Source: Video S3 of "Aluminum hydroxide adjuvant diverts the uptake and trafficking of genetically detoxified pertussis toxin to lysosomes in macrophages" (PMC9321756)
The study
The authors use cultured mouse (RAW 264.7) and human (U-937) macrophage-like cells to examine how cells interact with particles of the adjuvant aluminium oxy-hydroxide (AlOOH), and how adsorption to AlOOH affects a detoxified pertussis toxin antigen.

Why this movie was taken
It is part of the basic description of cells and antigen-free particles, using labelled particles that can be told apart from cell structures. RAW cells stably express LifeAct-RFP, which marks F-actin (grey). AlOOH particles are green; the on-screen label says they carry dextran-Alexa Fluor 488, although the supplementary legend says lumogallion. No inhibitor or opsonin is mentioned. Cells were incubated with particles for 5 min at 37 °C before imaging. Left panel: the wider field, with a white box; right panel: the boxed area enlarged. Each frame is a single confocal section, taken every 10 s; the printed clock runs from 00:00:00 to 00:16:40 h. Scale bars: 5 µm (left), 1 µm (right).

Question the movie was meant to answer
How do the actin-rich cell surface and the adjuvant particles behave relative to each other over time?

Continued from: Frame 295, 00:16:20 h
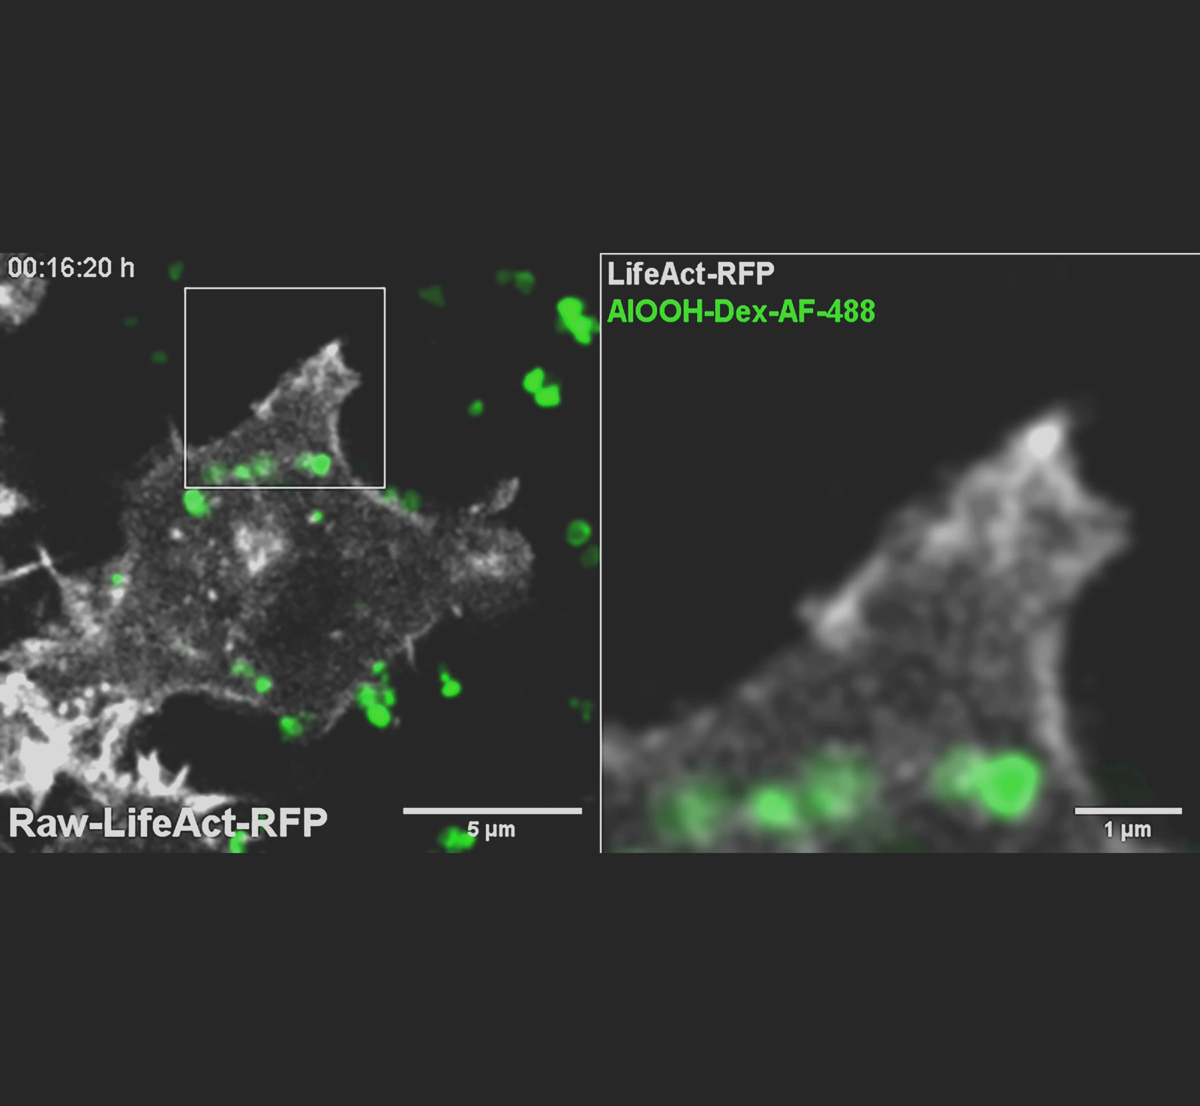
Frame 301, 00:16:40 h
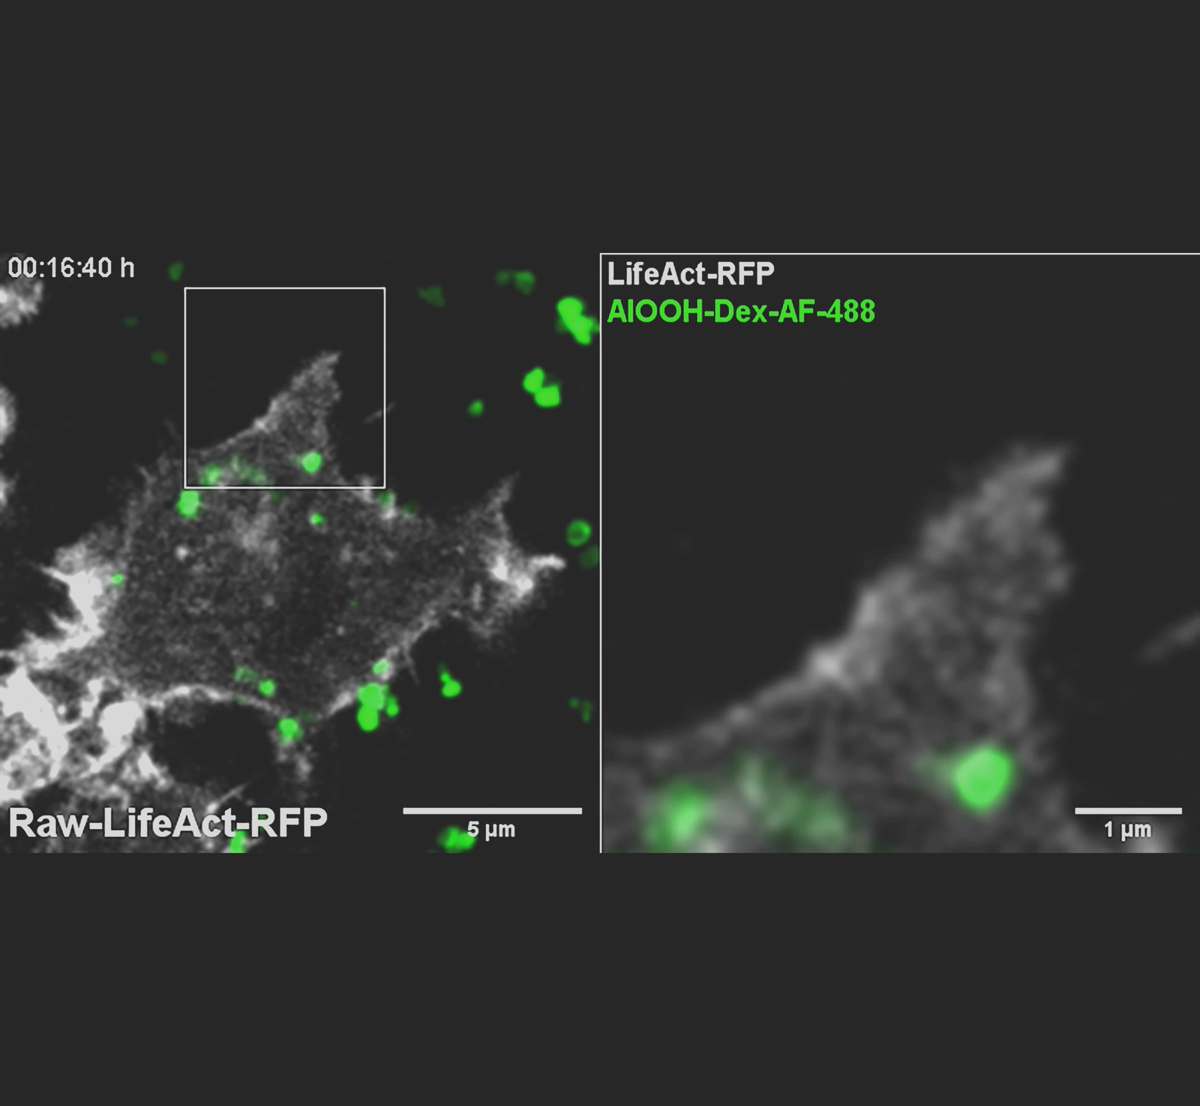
The macrophage strips the remaining dense F-actin from its peak and narrows it to a wedge of dim cortical mesh, while new ruffles form elsewhere. The bright tip weakens by 990 s and is gone by 1000 s. The flank facing the earlier contact site draws in by about 0.3-0.4 µm along most of its length, more near the tip, and the tip itself withdraws by about 0.5 µm, close to its previous rate of 1.6-1.7 µm/min. Disassembly with continued cortical tension would explain this steady retraction. An isolated thin process beside the peak is probably a filopodium cut by the section.

Particles at the base shift a few tenths of a micrometre and rearrange without following the tip, so they remain cell-associated but not proven internalised.

The rounded lobe brightens at 990 s, then collapses into a dense, spiky focus, while another ruffle gains F-actin beside a stationary particle.

Across the movie, constitutive ruffling brings the cell to particles; contact often fails, but adhesion and actin retraction sometimes carry them cellward. Complete engulfment remains likely for the smaller particle, but unproven in one section.

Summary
The macrophage uses cycles of F-actin assembly and retraction to sweep its surroundings, meeting AlOOH particles that mostly lie still. A ruffle crosses about 2 µm to reach the larger particle by 01:10-01:20, narrows to an actin-capped stalk at 02:30, then loses its visible link by 03:50 without bringing the particle in. The particle is pushed outward by about 0.2 µm during this contact and settles back as the actin cap disappears. The cell re-contacts and withdraws around 04:30-05:20. By 07:00 a filopodium reaches the smaller neighbour, and by 09:00 a thicker ruffle touches both. Retraction then carries the larger particle cellward, fastest from 09:40 to 10:10 at about 2 µm/min. The smaller is surrounded by F-actin at 12:00-13:10 and reaches the cell margin by 14:10. New ruffling at 14:40 meets a third aggregate, whose fate is lost, and fades to a dim wedge by 16:40. Branched assembly probably drives advance, and retrograde flow with myosin probably drives return; neither was tested. Ruffles on other flanks cycle independently throughout.

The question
The movie answers this partly. It shows clearly that the actin-rich surface moves to the particles: the larger one shifts by no more than about 0.2 µm, and outward, between 00:00 and 02:30 while the ruffle reaches it. Contact is often reversible (03:20-05:50), but sometimes particles move cellward with retracting protrusions (09:40-10:10 and 12:40-14:10), which supports adhesion. F-actin builds up before contact as well as during it, so particle-triggered assembly is not established. Engulfment of the smaller particle is likely from the actin ring at 13:50 and its later position inside the margin, but a single section cannot show closure. Directed attraction to particles is also unproven.

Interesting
1. Protrusions repeatedly return to the larger particle after losing visible contact (03:40-06:40). A residual membrane tether or lingering Rac signalling could guide them, though chance ruffling is possible. In unopsonised capture of surface-bound bacteria, retracting macrophage lamellipodia leave thin, long-lived contacts, and pickup needs a later lamellipodium (PMC3791455), so a hidden tether is plausible. Confidence is low. A membrane marker and Rac biosensor in fast 3D imaging, compared with matched particle-free sites, would test this.

2. The F-actin ring at 12:40-13:10 encloses the smaller particle with a dark space, suggesting loose, partly macropinocytic uptake rather than a tight phagocytic cup. Confidence is moderate for the geometry and low for the mechanism. A fluid-phase dye of another colour, 3D imaging and an outside-only particle label would show whether fluid enters and the compartment seals.

3. One protrusion moves the larger particle while leaving its neighbour behind (09:30-10:10), yet the neighbour moves later. Adhesion strength or local membrane flow may decide capture. Confidence is moderate that transport differs and low on why. Tracking particles with membrane and myosin markers, with myosin inhibition and altered particle coatings, would separate these.

